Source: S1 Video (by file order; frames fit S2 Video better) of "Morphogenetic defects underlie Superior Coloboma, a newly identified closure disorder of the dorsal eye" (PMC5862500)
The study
Prompted by patients with gaps in tissues of the upper (superior) eye, the authors re-examine how the dorsal side of the eye is shaped in zebrafish, chick and mouse embryos, and which signals control it.

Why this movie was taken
It is part of the basic description of normal eye morphogenesis. It shows one eye of a zebrafish embryo, single panel, greyscale fluorescence. If it is S2 Video, it is a live Tg(rx3:GFP) embryo in lateral view, started at 18 hpf; GFP marks the developing eye (optic cup and lens). No treatment is stated. The printed clock runs from 0:00:00 to about 6:30:00 (h:min:s) over 40 frames, about 10 min apart. A scale bar is drawn but its length is not given.

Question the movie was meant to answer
How does the shape of the developing eye change over these hours, including on its dorsal side, and how do its cells behave?

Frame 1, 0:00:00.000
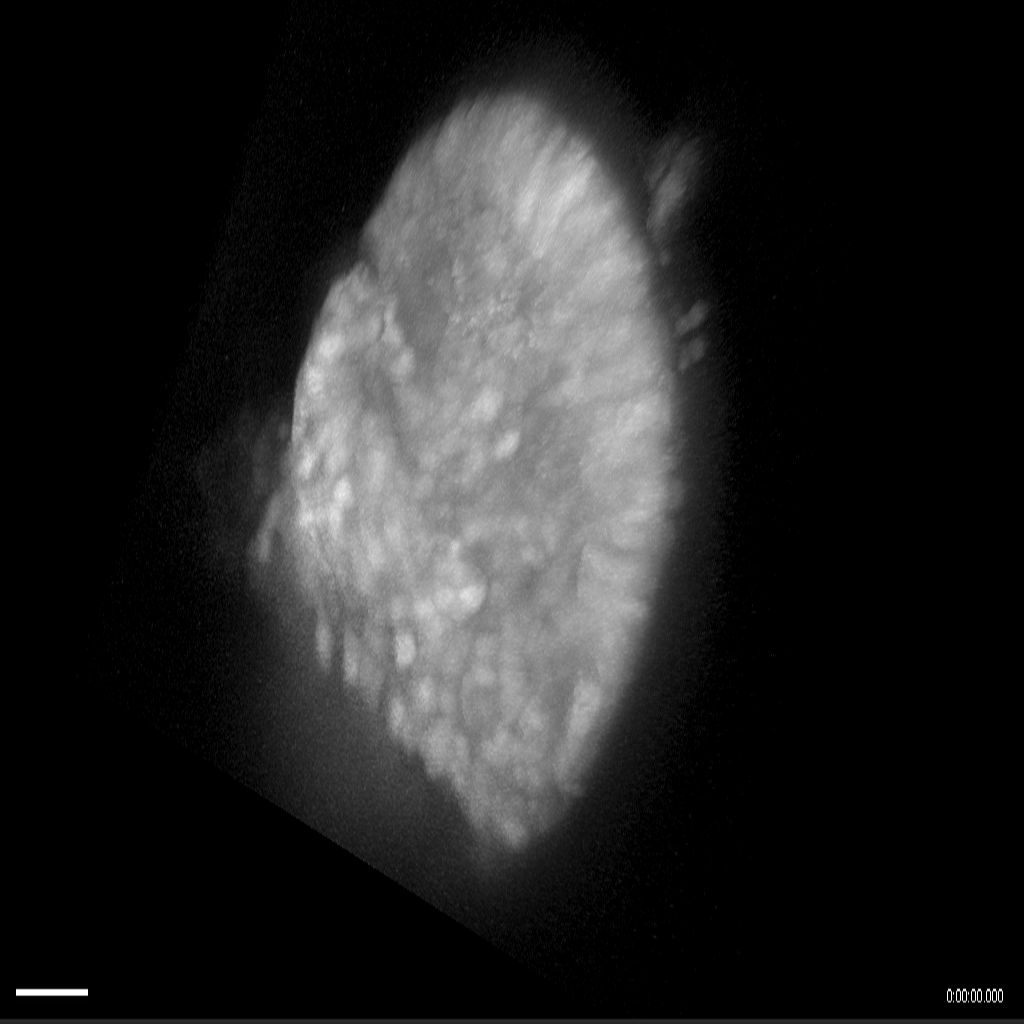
The developing zebrafish eye is at an early optic cup stage, still a long, flattened body about 1.85 times as long as it is wide rather than a round cup. In this rx3:GFP embryo at 18 hpf, GFP marks eye-field descendants, mostly neural retina progenitors; the line also labels the lens. In zebrafish, the optic vesicle grows out of the forebrain and its two layers then diverge. The lens-facing layer bends into retina as cells constrict basally, and most of the outer layer flows around the rim to join it (PMC4337729, PMC5380436). A dorsomedial patch of the outer layer instead flattens into pigmented epithelium (PMC8530511). Ventrally, the rim leaves a choroid fissure for blood vessels; dorsally, the margin's shaping is less understood, and patients with superior gaps make it the question here.

Along one long side, slender cells stand side by side across the wall, as expected of a pseudostratified neuroepithelium. The opposite flank is looser, with rounded, brighter cells, some perhaps entering mitosis, and a notch and dim cleft where two cell territories meet. That cleft could be a fold, a groove or the edge of the forming cup; one frame cannot decide, nor fix dorsal and ventral. A few labelled cells lie outside the eye, of unknown identity. No distinct round lens is evident yet.

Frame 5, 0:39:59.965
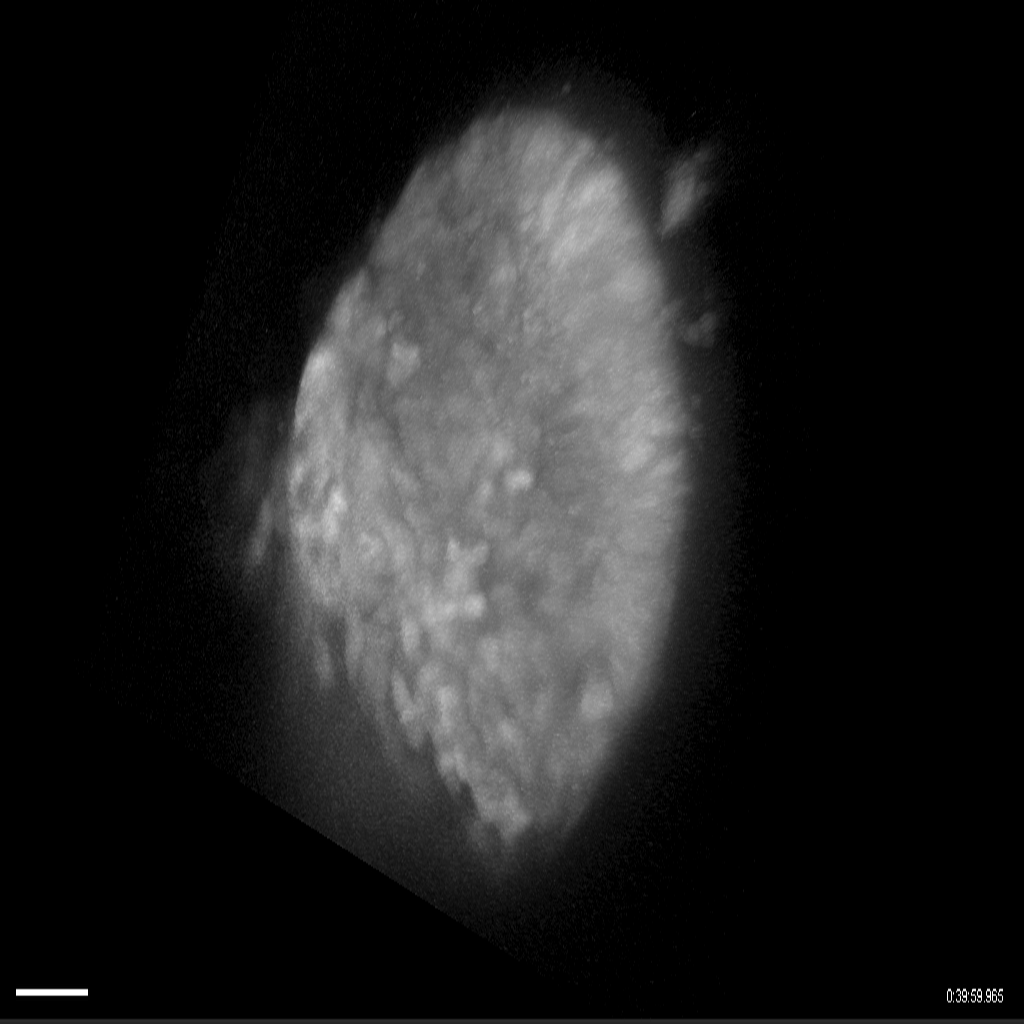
The eye is starting to round up, about 1-3% shorter and 3-5% broader than forty minutes earlier. The notch in its looser flank softens over the first twenty minutes but does not close: by forty minutes it is again a small step, still backed by the dim cleft. The two cell territories are therefore reshaping along a boundary that persists, although a slight tilt of the embryo could also soften and re-expose the notch. In zebrafish, rim cells moving into the retina, together with basal constriction, drive such rounding; whether they do so here is not resolved.

Beside the cleft, a strip of elongated cells condenses into a compact cluster. In the central tissue a bright cell moves away from the broad end by about 4% of the eye's length, more than the broad end itself shifts, so cells are probably rearranging locally. Near the tapered end, an elongated bright profile gives way to a rounded one, possibly a progenitor entering mitosis, but no division is seen. The opposite wall keeps its columnar order, so the epithelium stays cohesive as the shape changes. No lens is distinct yet.

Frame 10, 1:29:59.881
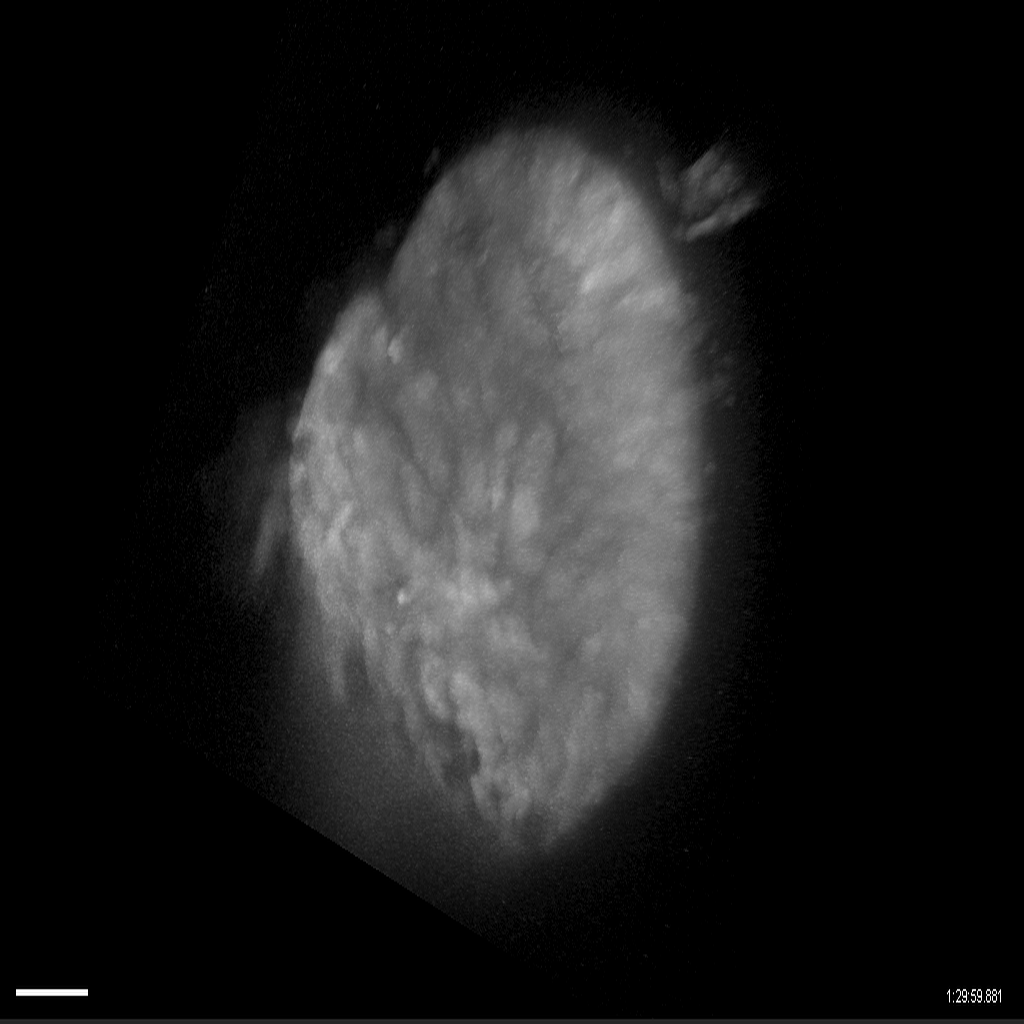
The eye completes most of its rounding in this interval: the length-to-width ratio drops to about 1.6 as the long axis shortens, mostly at the broad end, the columnar wall bows outward and the tapered end fills out. Meanwhile the flank notch sharpens into a step between the two territories, and a dark band continues inward from it. That favours a real boundary, such as a folding rim or a groove in the margin, over simple fusion, though rotation of the eye could also expose it.

Centrally, elongated profiles come into view fanning toward the broad end. The bright rounded cell seen earlier remains traceable at the base of one of them; it keeps moving away from the broad end, dims and stretches into an oval by 1:30. Progenitors are probably taking on epithelial shape, but I see no division. Near the tapered end a dark gap opens in the ragged margin, perhaps as cells separate or fold inward; calling it the choroid fissure would be premature. Beside the broad end, the labelled cells outside the eye spread into a larger cluster of distinct, elongated cells, shifting away from it.

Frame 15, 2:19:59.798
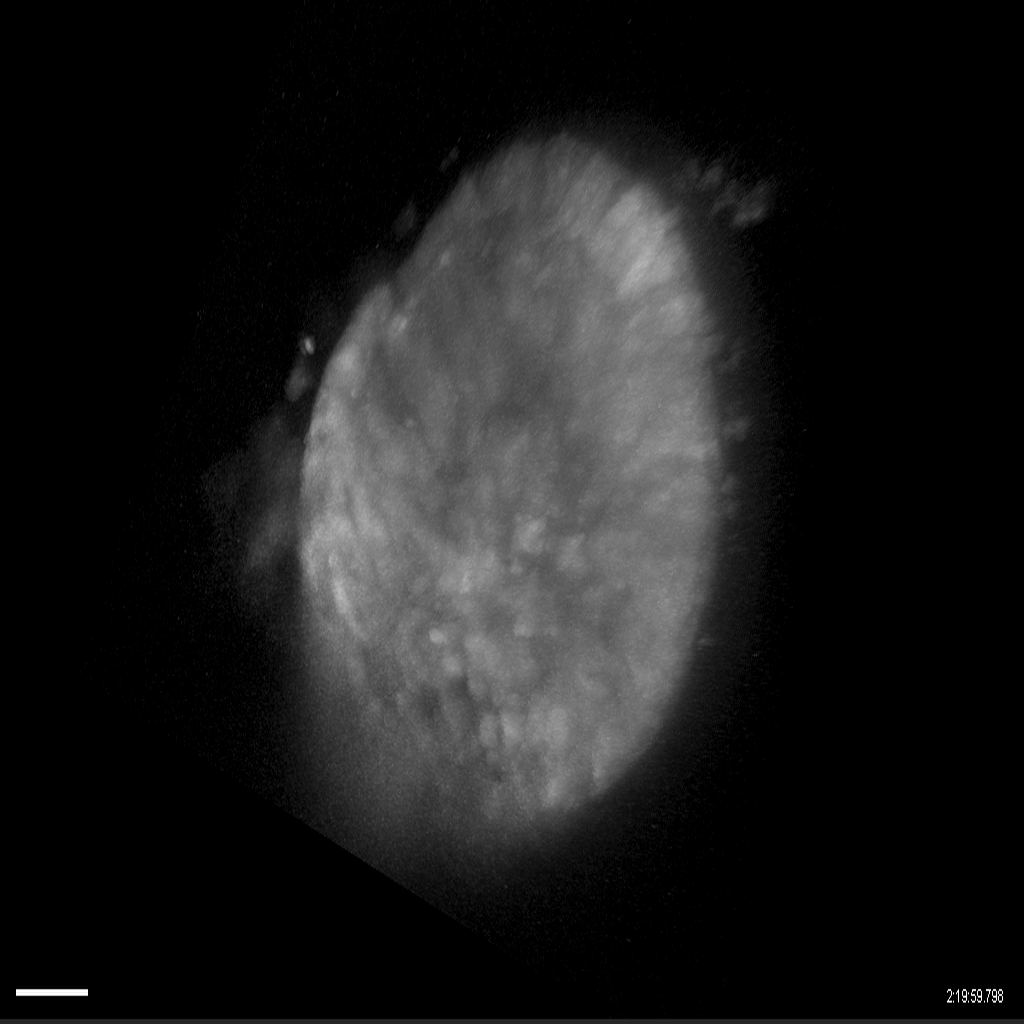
The eye is consolidating more than changing shape: its length and width now barely change, and its looser flank becomes a smoother, more continuous margin. Cells there now lie lengthwise along the edge, and the step between the two territories becomes shallower, while the dark band running inward from it stays as strong as before. Probably the margin cells are being drawn into a coherent rim over a boundary that remains, although tilt could also soften the step.

Near the tapered end, the dark gap gradually breaks into narrow slits between rounded and elongated cells. It therefore looks more like spacing during rearrangement than a single open fissure, unless the tissue has moved out of view.

Centrally, the fan of elongated cells fades, leaving short, rounded profiles below a dimmer area. The bright cell followed so far probably rounds up again near 1:50 and stops moving away from the broad end. This weakens my suggestion of lasting epithelial elongation; cells may be rounding for mitosis or changing depth, and no division or lens is resolved. The columnar wall stays ordered. Outside the eye, the cluster beside the broad end disperses and dims, while isolated labelled cells become clearer along the looser flank; their origin is unknown.

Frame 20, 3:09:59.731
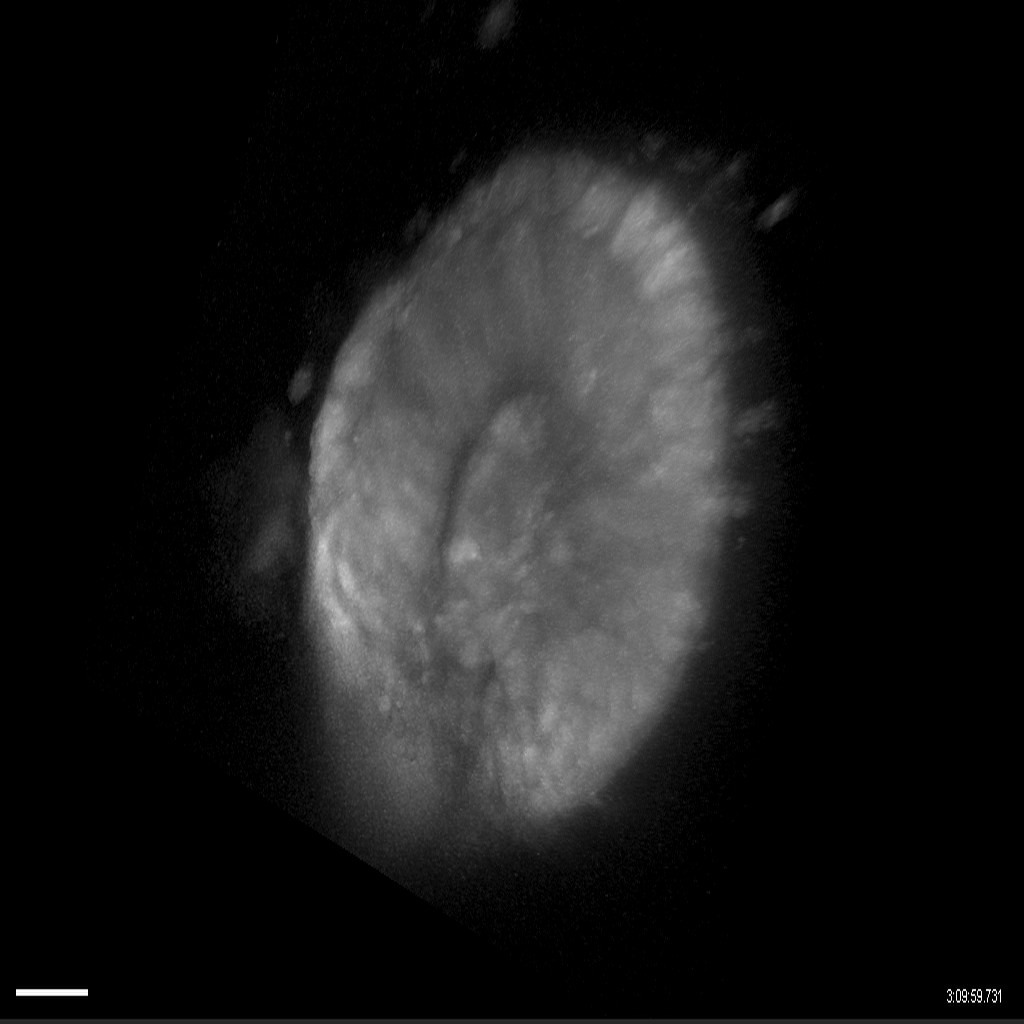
The eye is now separating a central body from the surrounding wall, the first clear internal boundary of the movie. A short edge appears by about 2:30 around a rounded tip in the centre, then lengthens toward the tapered end and deepens into a curved dark groove by 3:10. Cells on the broad-end side fan out around it, as expected when retinal epithelium wraps a cup cavity. The central body is probably the young lens, which this line also labels, or retina curving beneath it. In zebrafish the lens rounds up as a solid mass while the cup closes around it. Its far side still merges with the columnar wall, so a one-sided fold remains possible.

Near the tapered end, slits gather into a dim seam roughly in line with the groove. It could be an early choroid fissure. On the flank the outer step flattens gradually, but the dark band inside it still runs as a radial line toward the groove, so the two territories have smoothed at the surface without visibly merging. Outside, the cluster beside the broad end thins as elongated cells separate, suggesting migration.

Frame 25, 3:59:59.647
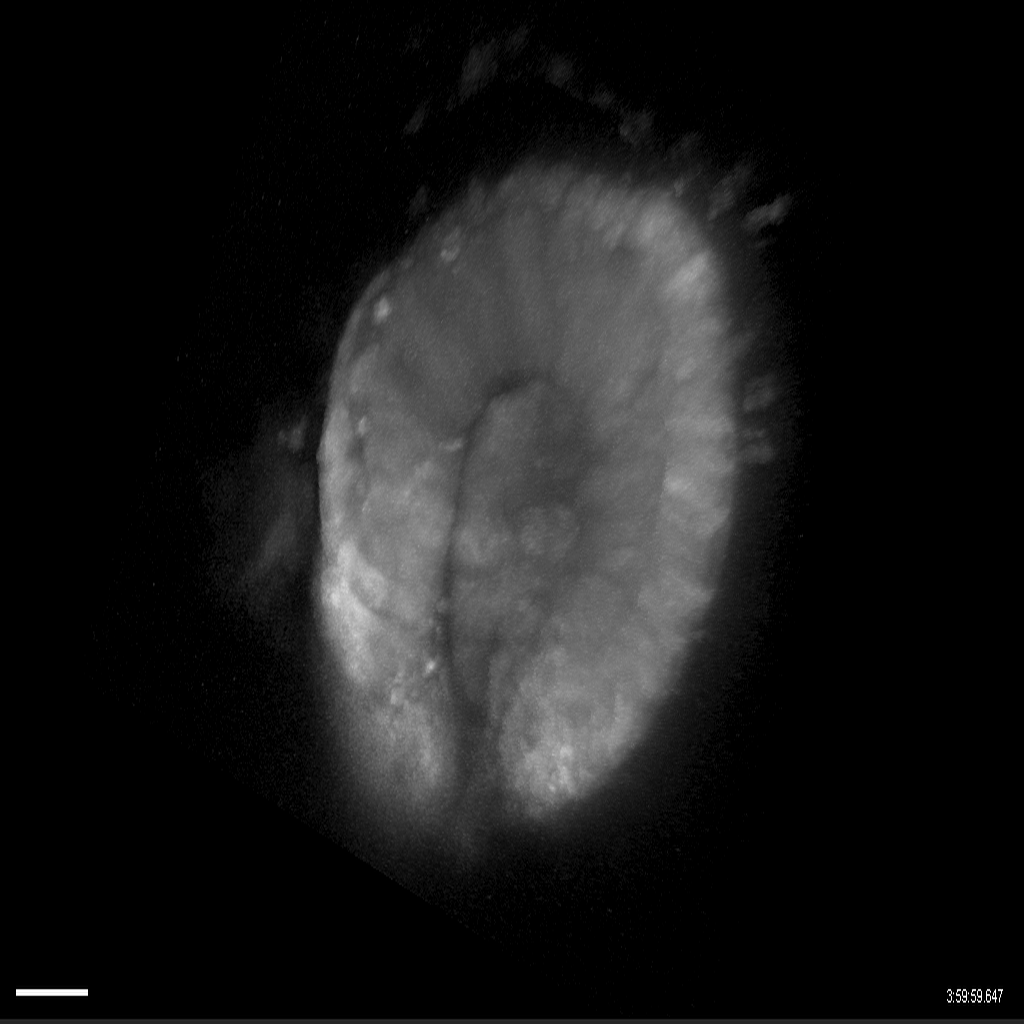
The cup is now being divided at its tapered end by what is very probably the choroid fissure. Over the first twenty minutes the scattered slits merge into one seam continuous with the central groove. The seam then deepens into a dark channel between two lobes, and the flank-side lobe becomes better defined. In another rx3:GFP eye from 22 hpf with its axis labelled, such a deep opening is ventral and only a narrow furrow lies dorsally, which would make the tapered end ventral and the broad end dorsal here.

The central body is more clearly outlined as the groove hooks over its tip, while rounded cell profiles remain inside it. It is probably the lens, with retinal cells fanning around its broad-end side in sharper radial order. Overall length and width barely change, but the broad end keeps filling out. On the flank, the old step reduces to a slight angle as a thin outer sheet begins to lift off across it from about 3:30; beneath it the radial dark line still reaches the groove. That line could be a dorsal furrow or a lasting cell border. Small bright bodies lie along the groove and flank, possibly dying cells or fragments. The extra cells beyond the broad end may partly reflect a shifted edge of the imaged volume.

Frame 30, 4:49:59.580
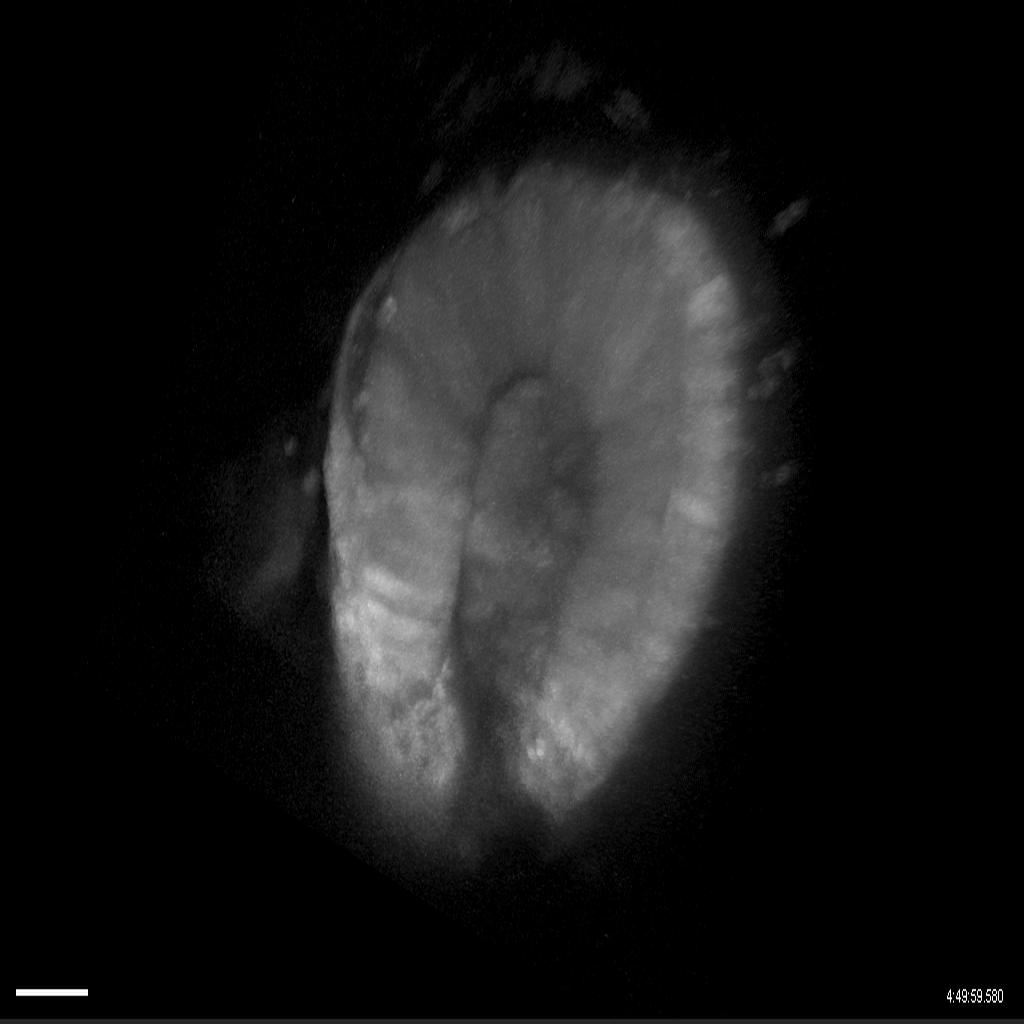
The eye is now organised as a horseshoe of retina around a central opening that runs out through the probable choroid fissure. From about 4:20, the already dim central body gains a border against the columnar wall, having been outlined mainly on its flank side before. This weakens the one-sided fold I had kept open. Its continuity with the widening channel, however, means it may be the cup opening with dim lens or deeper retina inside, rather than lens alone. The round profiles within it fade into a patchy band, with no division resolved.

The flank-side lobe is becoming more epithelial: bright, slender cells increasingly span it from outer surface to groove, resembling the opposite wall. Probably cells brought in around the rim are aligning as retinal neuroepithelium. Farther toward the broad end, the thin outer sheet now stands apart from this retina across a wider dark gap, possibly the flattening outer layer. Beneath it the radial dark line from the old notch still reaches the groove, though it is fainter than during the first hours. Overall size hardly changes, and small bright bodies persist at the fissure lips. The broad end, probably dorsal, keeps its radial fan with no open gap.

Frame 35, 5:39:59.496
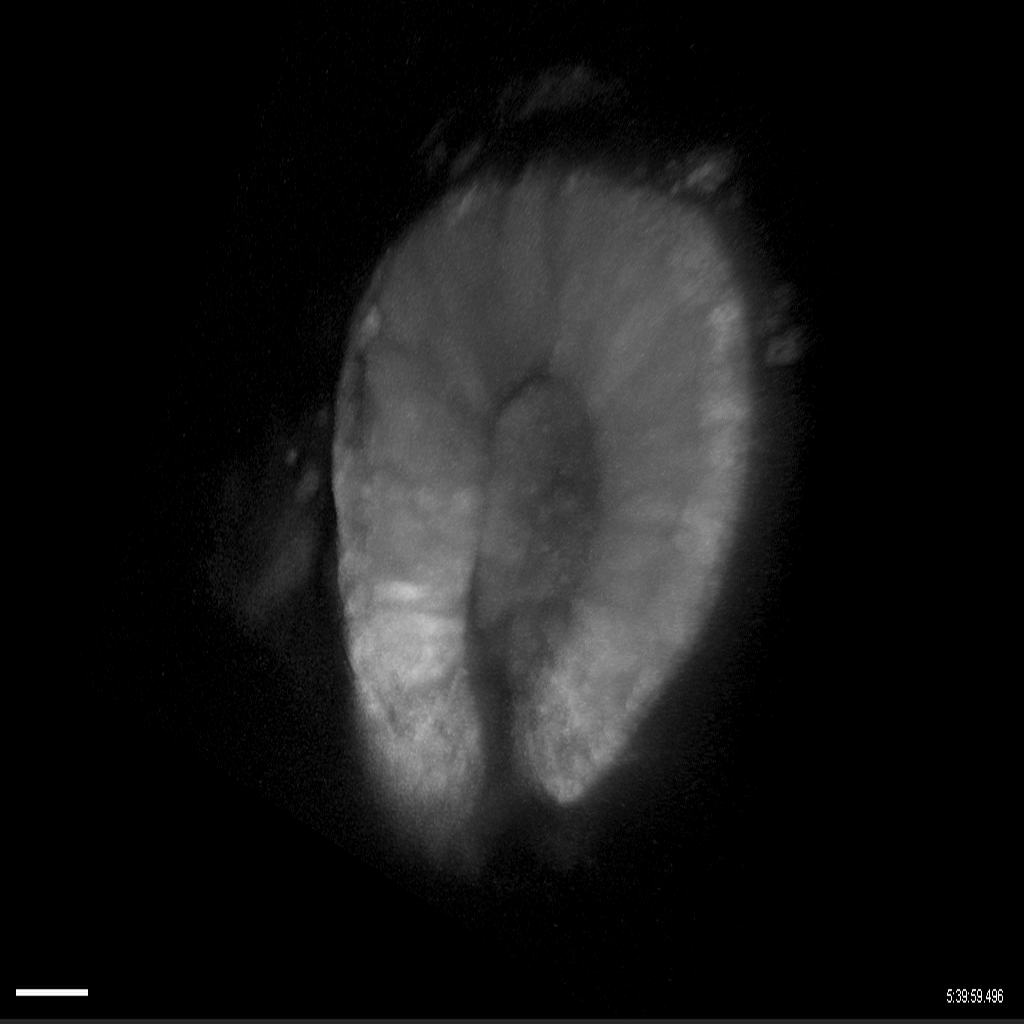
The central body is becoming a closed oval, which favours a young lens seated in the cup over my alternative of an open cavity continuous with the fissure. Its border against the columnar wall sharpens first. From about 5:20, an edge also appears across its ventral end (if the tapered end is ventral), separating it from the channel and a small dim tissue patch, perhaps deeper retina.

The two fissure lips draw modestly closer and stay apart, so the channel narrows without fusing. Retinal growth and rim movement probably bring them together, though a change in depth could contribute. The bright bodies at the lips disappear after about 5:00, as if debris were cleared or left view. On the flank, the gap beneath the thin outer sheet shortens.

The probable dorsal retina changes little: dark radial lines that have crossed its fan for hours hold their contrast, one meeting the central groove. The line that runs in from the old flank notch fades further but can still be followed. They may be cell borders or shallow dorsal grooves; no open gap is seen. Labelled cells outside the eye shift along its surface, consistent with migration.

